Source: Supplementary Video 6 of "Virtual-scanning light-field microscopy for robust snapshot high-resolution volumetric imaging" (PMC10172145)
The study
The authors use a physics-based neural network to raise the resolution of single-snapshot light-field images, giving fast 3D fluorescence imaging without physical scanning. They test it in cultured cells, zebrafish, mouse liver and Drosophila.

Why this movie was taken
It is the voltage-imaging demonstration, in awake adult female Drosophila (MB065B-GAL4 > 20×UAS-pAce). The voltage indicator pAce is in sparsely labelled PPL1 dopamine neurons; its fluorescence follows membrane voltage. Volumes were taken at 500 per second (2 ms apart) with a ×25/1.05 NA water objective and are shown as 3D renderings. Title cards separate the parts. Part I: spontaneous activity, neurons at 15 µm depth. Part II, per the text: another fly, neurons about 100 µm deep, including PPL1-α'2α2; 3% benzaldehyde odour was used in that experiment, but whether it applies to the clip shown is unsure. Identified spikes are drawn as flashes of light, and the subframe sequence is computed from an interpolated peak-time map, not raw frames. Playing speed changes; the last frame is marked 0.0005, T = 1467.20 ms, scale bar 30 µm.

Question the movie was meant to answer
How does the voltage signal vary over time and across the different parts of the labelled neurons?

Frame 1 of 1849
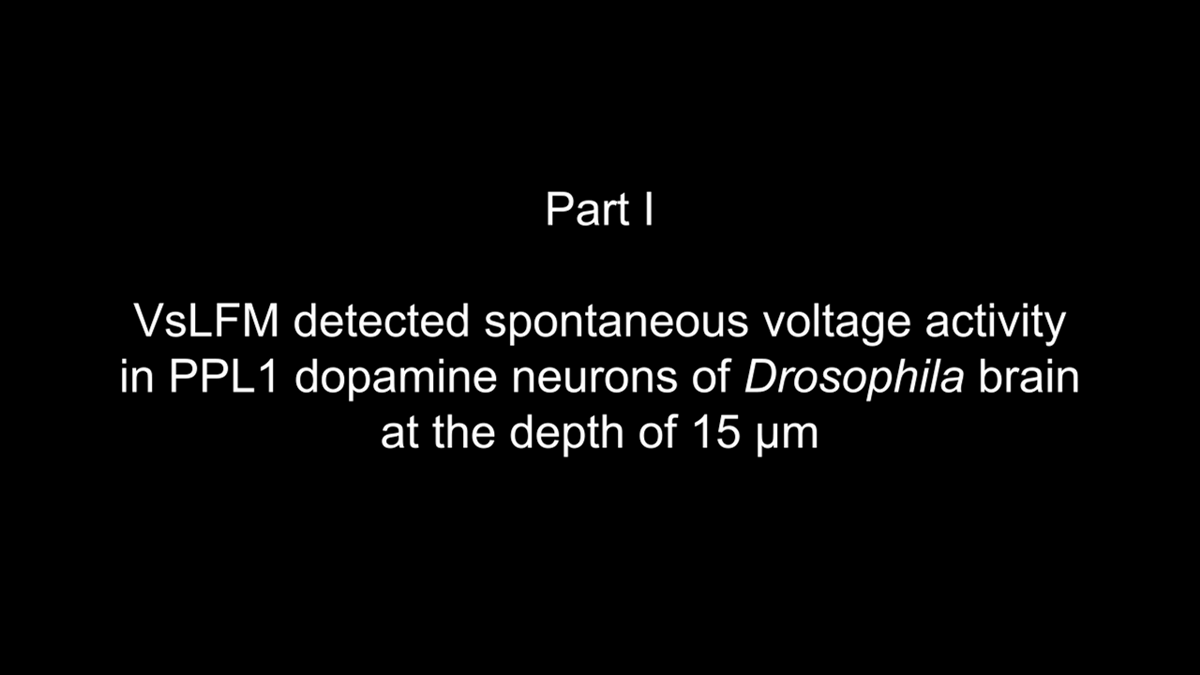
The system is a small set of PPL1 dopamine neurons in the brain of an awake fly. In other work, each PPL1 type sends its axon to a particular compartment of the mushroom body, where dopamine released during punishment or other salient events changes the synapses from Kenyon cells onto output neurons, and so changes what the fly learns about an odour. These neurons also fire without an imposed stimulus, and this ongoing activity is linked to internal state and to forgetting.

As in most insect neurons, the cell body hangs off a thin neurite. Spikes usually start out along the axon, so the soma may see only a weakened, slightly delayed copy. Voltage can therefore differ between parts of one cell. The neurons carry pAce, a rhodopsin–fluorescent protein sensor in the membrane, which is known to brighten on depolarisation. Sampling every 2 ms should catch individual spikes, but travel within such a short arbor may take less than one sample, hence the later interpolated timing.

No neuron is visible yet: the card only announces spontaneous activity in PPL1 neurons 15 µm deep. Their resting voltage, firing rate and spike path remain unknown here, and firing in this part should reflect intrinsic drive and ongoing circuit input rather than a delivered odour.

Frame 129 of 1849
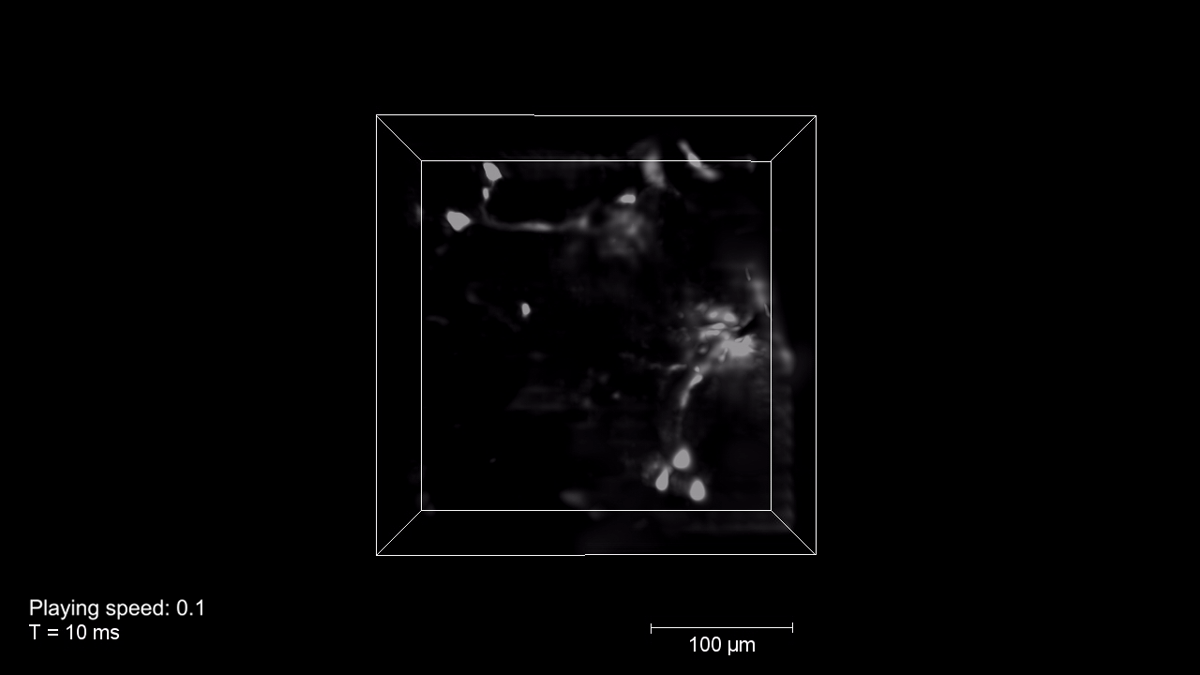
The labelled dopamine neurons are now visible, and no identified spike is marked at T = 10 ms, only about five volumes into the recording. They show the cell plan outlined earlier: three compact somata sit together in one group and at least two in another, one at the far end of the shared neurite and one on a short side branch. From each group a neurite, or a few bundled together, runs roughly 65–100 µm to a diffuse or patchy arbor. Those arbors are probably the neuropil where the cells receive input or release dopamine, but this view cannot separate dendrites from axon terminals.

The soma groups lie about 250 µm apart and their arbors only about 110 µm, so they could be the paired PPL1 clusters of the two hemispheres, though no landmark confirms it. In other work almost every PPL1 type keeps its dendrites on its own side but sends axon to the same compartment in both hemispheres (PMC4273437). If that holds here, one neuron's spike could appear in both arbors.

The somata's stronger signal does not mean they are more depolarised. Resting pAce fluorescence also depends on how much sensor each region holds, including any retained inside the soma, and thin branches contribute little. Voltage must be read from change over time at each site, so this view supplies the map and not yet the activity.

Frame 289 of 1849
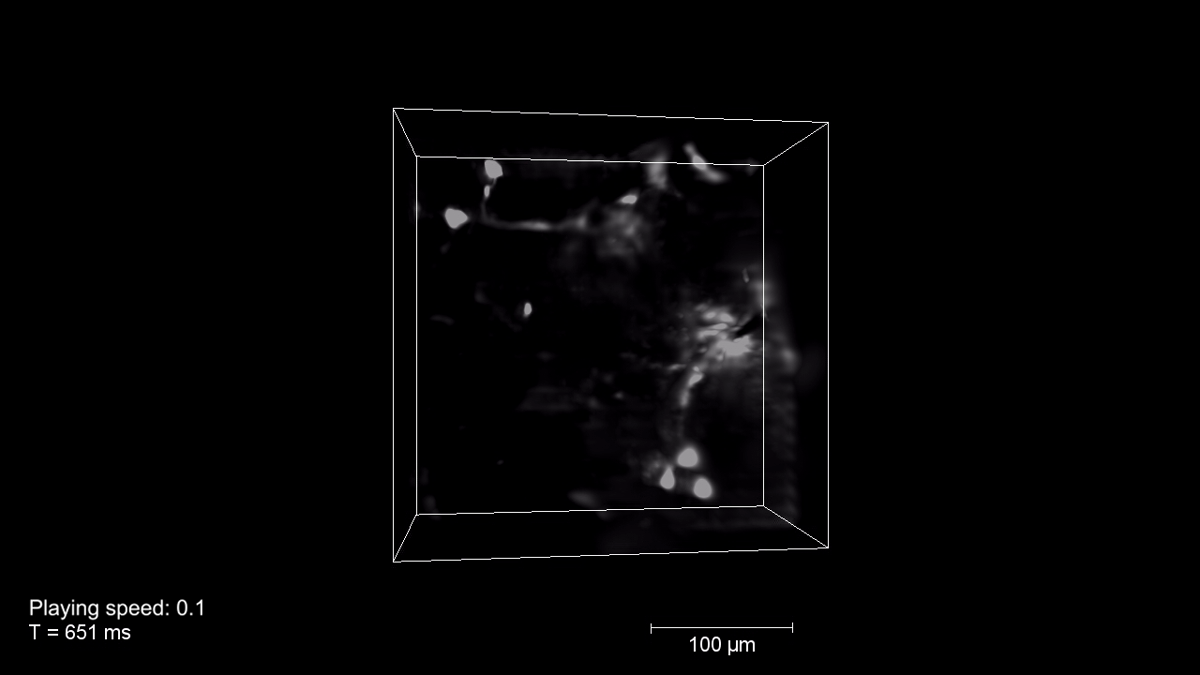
Both groups of dopamine neurons fire repeatedly without a delivered stimulus, each in its own pattern. The three-soma group's arbor is marked across its dense core at T = 90 ms, together with the spot where its neurite enters, and more broadly, with the neighbouring patches, at 218 ms. In the two-soma group, the soma on the side branch and a large patch of arbor are marked together at 170 and 474 ms, while the soma at the far end of the neurite is marked alone at 426 ms. The two somata therefore belong to cells that can spike separately, and a spike can reach a cell body strongly enough to be detected. Each clear mark is gone within 16 ms. Probably sodium channels depolarised the membrane and potassium current then restored it, though the drawn flash cannot give the true spike width.

The three clustered somata behave differently. During the broad arbor spikes they stay unmarked, which fits a spike generated out in the axon and reaching the cell body much weakened. Only at 234 ms, 16 ms after the broad spike, does a narrow strip appear between two of them, too late for simple conduction over less than 100 µm and so probably a separate event or cell.

Smaller arbor marks at 202, 266 and 522 ms could be single branches, a spike caught early or late, or detection noise. At no sampled moment here were both groups clearly marked together.

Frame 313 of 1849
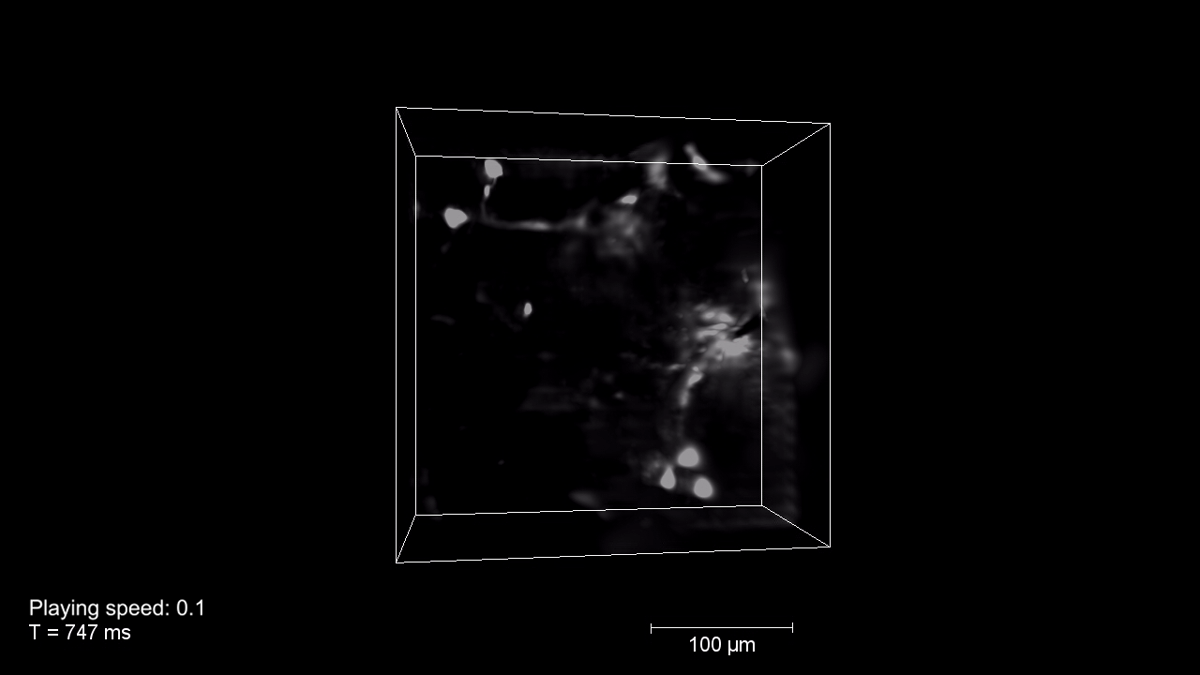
The same arbor fired at least twice more, with spikes marked at T = 667 and 731 ms and none at 683 or 747 ms. The 64 ms gap leaves ample time for sodium channels to recover, so these are probably separate spikes driven by intrinsic excitability or ongoing input. Spikes between the sampled moments could have been missed, so this is not a firing rate.

The two events differ. At 667 ms nearly the whole dense core and its neighbouring patches are marked. At 731 ms the arbor is marked more weakly and patchily, yet the neurite where it meets the arbor is marked more clearly, with a faint trace at the edge of one soma. This could be a later phase of a spike spreading back toward the cell body, or a different neuron in the bundle. The soma trace is too faint to settle it. The other group shows no comparable spike, which supports independent firing.

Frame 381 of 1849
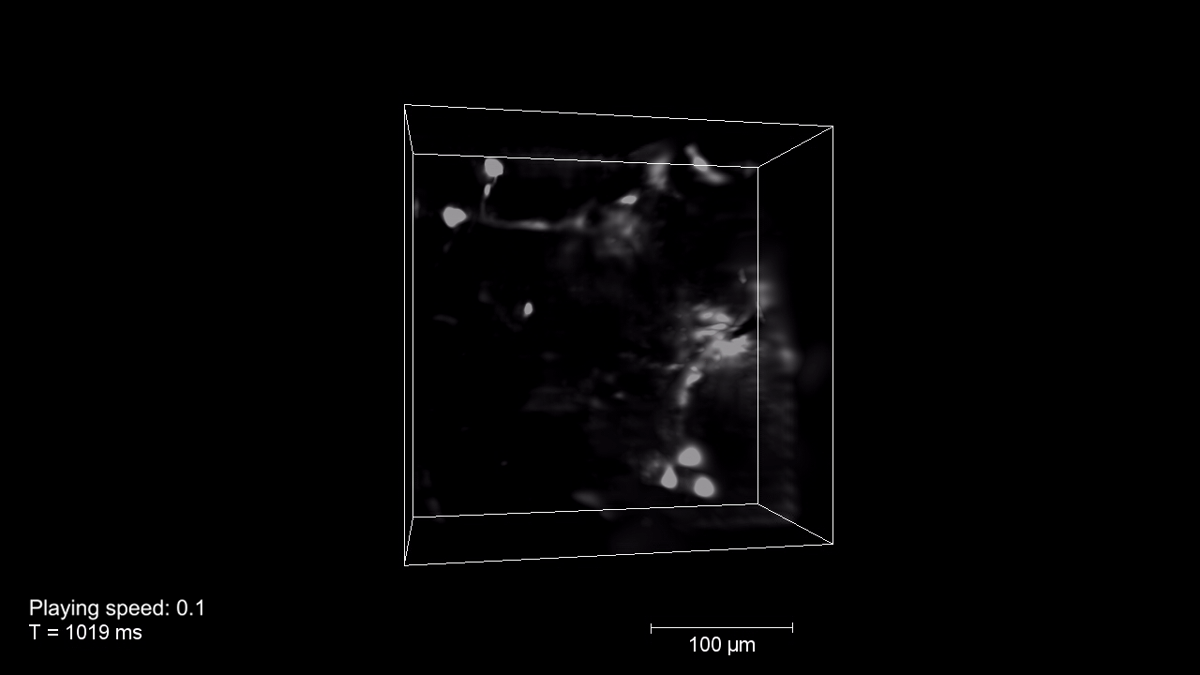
Spikes now alternate between the groups, and one moment links them weakly. At T = 763 ms the two-soma group's arbor is marked strongly with neither soma, while a small part of the three-soma group's dense core is marked too. At 971 ms the side-branch soma is marked strongly together with small spots in its arbor, the far-end soma carries only a faint trace, and the three-soma group is unmarked, so probably a single cell spiked. The neurite between soma and arbor is not marked, though a spike linking them must pass along it. Probably its thin membrane gives too little pAce signal, or its peak fell at another moment.

The same arbor can thus be marked with its soma at one time and without it at another. Either a spike sometimes fails to invade the soma detectably, or different cells share this neuropil.

The three-soma group's arbor had a small marked patch at 843 ms, far more confined than the 667 ms event. It could be a few branches of one neuron, or an early or late phase of a wider spike. At 1003 ms this arbor fired broadly again, with the dense core and the neurite's entry marked as one continuous region, as expected if the spike involves the axon where it reaches the neuropil. By 1019 ms no spike is marked.

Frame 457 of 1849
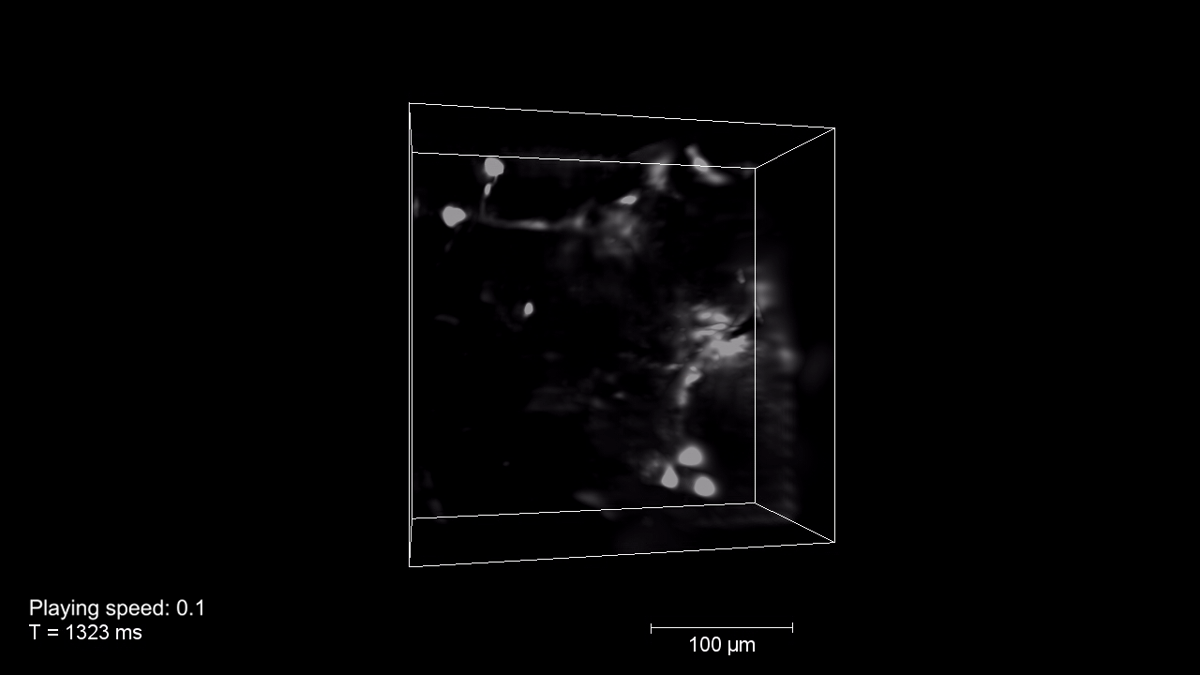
Both groups keep firing, and the two cells of the two-soma group again do so separately. At T = 1131 ms the side-branch soma is marked over nearly its whole area while its arbor shows nothing; at 1259 ms the far-end soma is marked instead. A soma without its arbor is the reverse of 763 ms. The arbor's peak may have fallen in another volume, or the axon may terminate somewhere else in the field.

The three-soma group's arbor is marked at 1211 ms, mainly in the patches beyond the dense core, and more widely at 1259 ms, across those patches and the nearer part of the core. That second event coincides with the far-end soma of the other group. If the groups are paired hemispheres, one bilateral axon could explain a soma on one side and an arbor on the other; chance or shared input would look the same.

At 1275 ms, 16 ms after the broad event, a faint strip returns between two of the clustered somata, at the place marked at 234 ms. The recurrence favours a real proximal neurite or cell edge over noise, although 16 ms is too long for a spike merely travelling back from the arbor. Only a trace remains at 1307 ms and nothing at 1323 ms.

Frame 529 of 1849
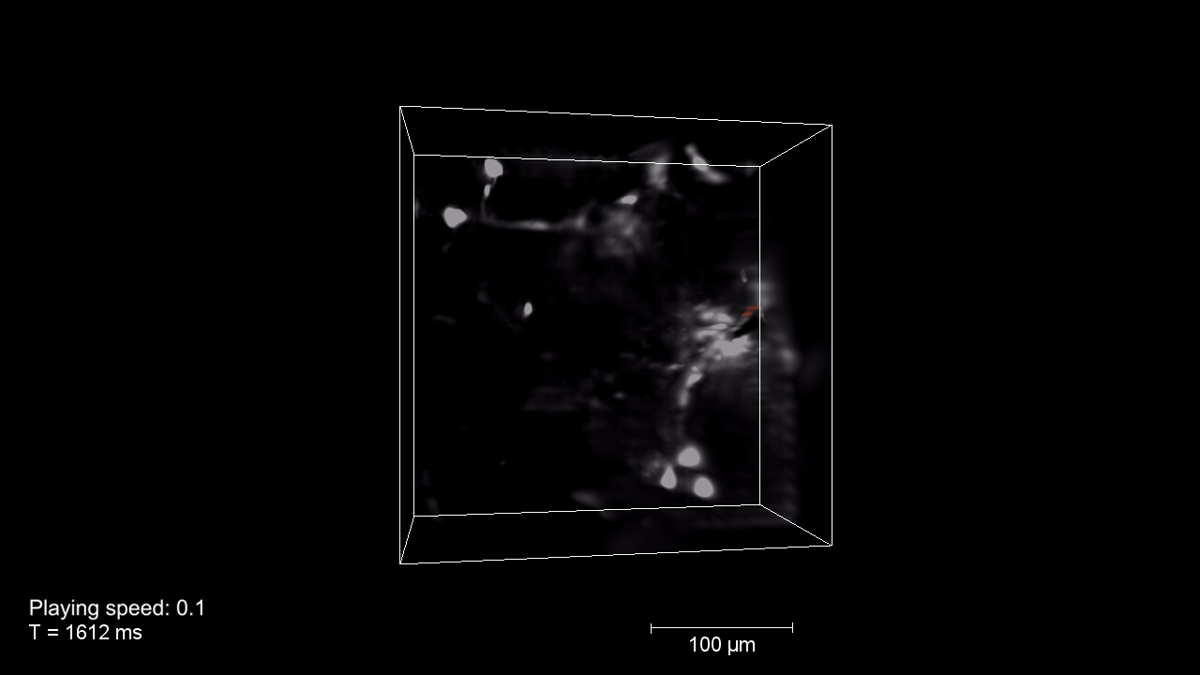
The three-soma group's arbor fires a broad spike and then a series of much smaller events. At T = 1339 ms the dense core, adjoining patches and the neurite's entry are marked together. Later marks are confined: part of the core and patches at 1483 ms, small pieces at 1531 and 1579 ms, and only a thin strip at the arbor's far edge at 1611 ms. The small ones may come from neurons whose branches occupy only part of this neuropil, or from wider spikes caught early or late. A truly local depolarisation that failed to spread is possible, but single moments cannot show that.

Between the last two arbor marks, at 1595 ms, a strip is marked along the edge of one clustered soma, again beside its neighbour. Three successive moments, 16 ms apart, thus show arbor, soma edge and arbor edge. Conduction across this cell should take a few milliseconds at most, so these are probably separate spikes, perhaps in different cells.

The two-soma group is nearly quiet, with a weak mark on the far-end soma at 1483 ms, at the same moment as the other group's arbor, and a tiny spot in its own arbor at 1579 ms. No mark is seen from 1355 to 1467 ms at the moments sampled.

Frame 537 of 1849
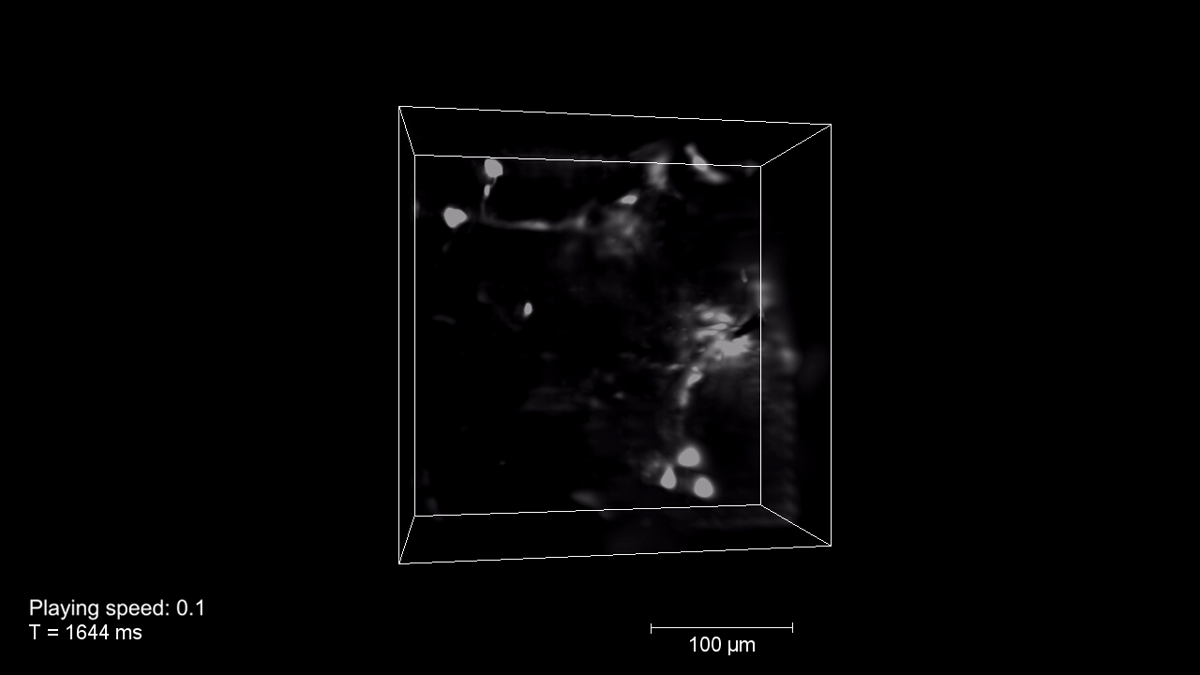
The three-soma group's arbor fires a strong spike at T = 1628 ms, with almost the whole dense core and the adjoining patches marked together, more intensely than the edge strip 16 ms earlier. By 1644 ms no mark remains, so the arbor has probably repolarised through potassium current. If these branches are axon terminals, such a spike would open calcium channels and could release dopamine across much of the arbor at once. The broad mark means either one neuron branching throughout it or several cells firing nearly together.

The edge strip itself is not marked at 1628 ms, and 16 ms is far longer than a spike should need to cross this arbor. The strip was therefore probably a separate event, perhaps in another neuron, rather than the leading edge of this spike. The somata and neurite again stay unmarked, despite the strong arbor signal. The two-soma group's arbor carries only a faint spot, too weak to show coordinated firing.

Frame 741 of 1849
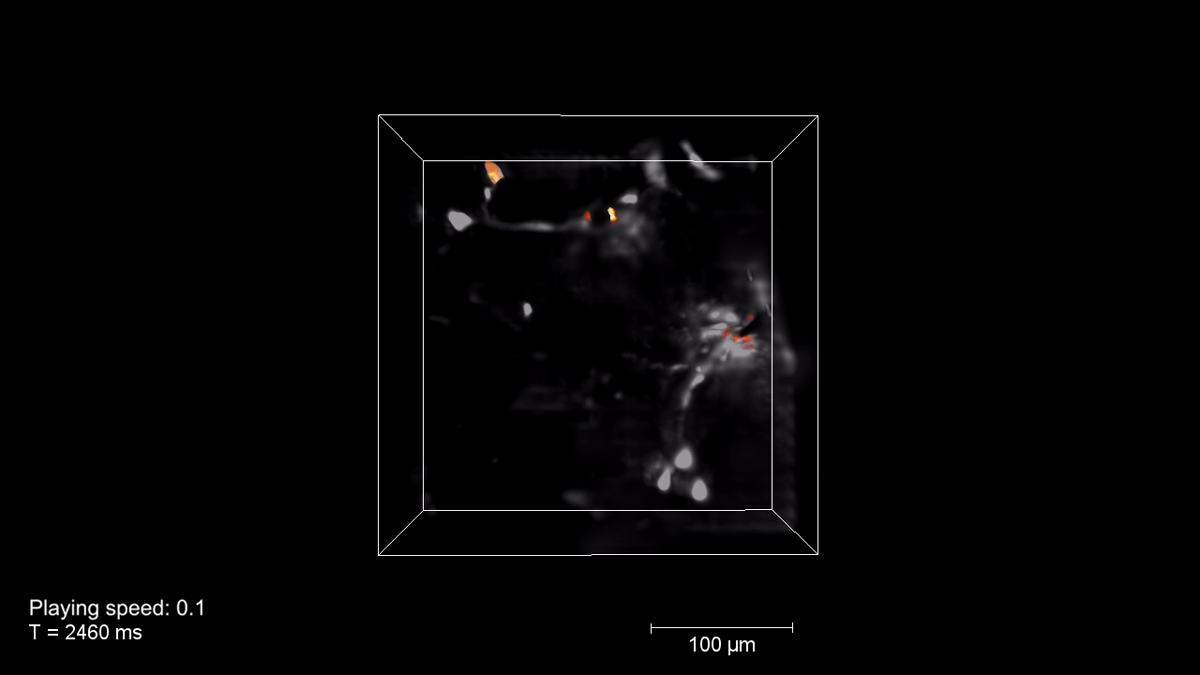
Spiking continues in both groups, in many small events rather than one broad one. The three-soma group's neurite is marked on its own at T = 1707 ms, partway along, and at 1819 ms, where it enters the arbor. This shows that the neurite can carry a detectable spike signal, so its absence during broad arbor spikes is not explained by sensor alone. The dense core is marked at 1755 ms and in strips along one side at 2060 ms, with small patches at 1675, 2028 and 2108 ms. Different neurons or branches probably take part in different events.

In the two-soma group the far-end soma is marked weakly at 1739 ms and clearly at 2092 ms, both times without its own arbor. The side-branch soma is marked faintly with a stronger arbor patch at 2156 ms, and strongly at 2460 ms with two spots where the neurite enters the arbor. The neighbouring soma is unmarked in each case, so probably one cell spikes at a time.

The groups coincide at 1787 ms (small marks in both arbors), 2092 ms (far-end soma and the other arbor's patches) and 2460 ms (weak marks in the other arbor's core), yet several events involve one group alone. Shared input, or bilateral axons if these are paired hemispheres, could produce such overlap, as could chance. No clear mark falls between about 2170 and 2330 ms.

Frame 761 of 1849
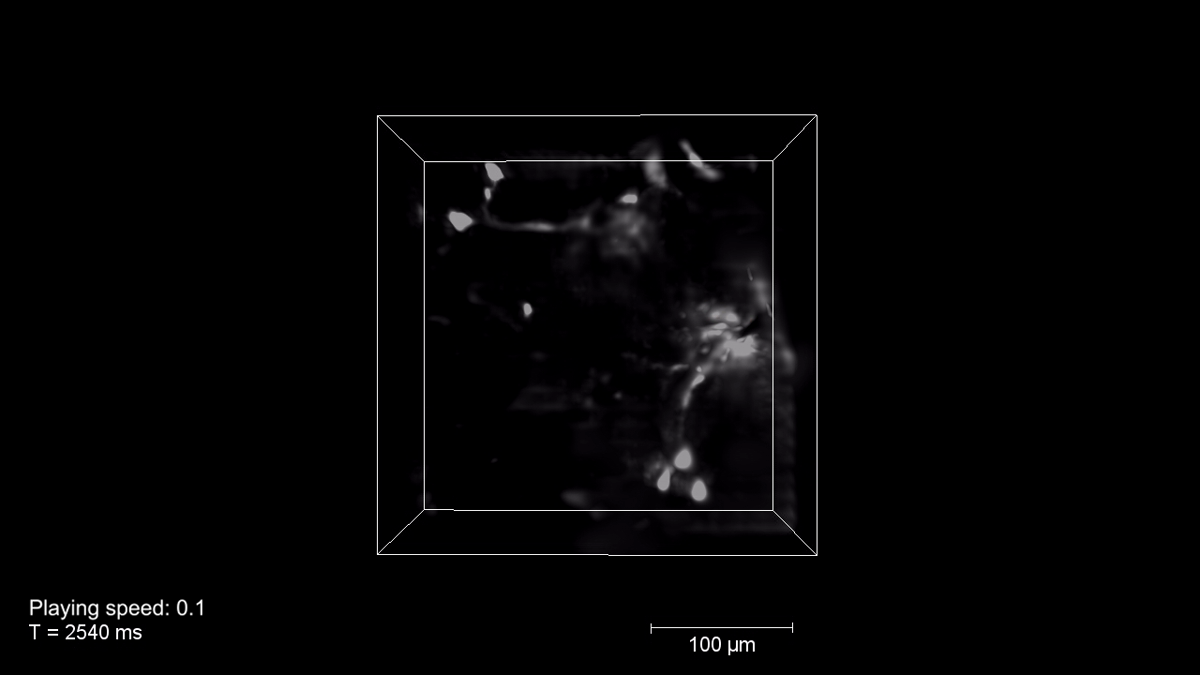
Both groups of dopamine neurons have fallen back to baseline after the overlapping activity at T = 2460 ms. By 2476 ms the firing soma, the two spots where its neurite enters the arbor and the core of the three-soma group's arbor have all lost their marks. The soma therefore shows no spike mark lingering beyond the arbor's, at least within 16 ms, as expected if the same brief spike was seen at both ends of the cell.

No spike is marked again through 2540 ms. These moments are about 16 ms apart, so a pause is likely, although a spike lasting a few milliseconds could still fall between them. The overlap was probably not the start of a sustained burst shared by both groups. The neurons are probably held below threshold by potassium and leak currents until further input or intrinsic drive arrives, but subthreshold voltage is not drawn as a flash here.

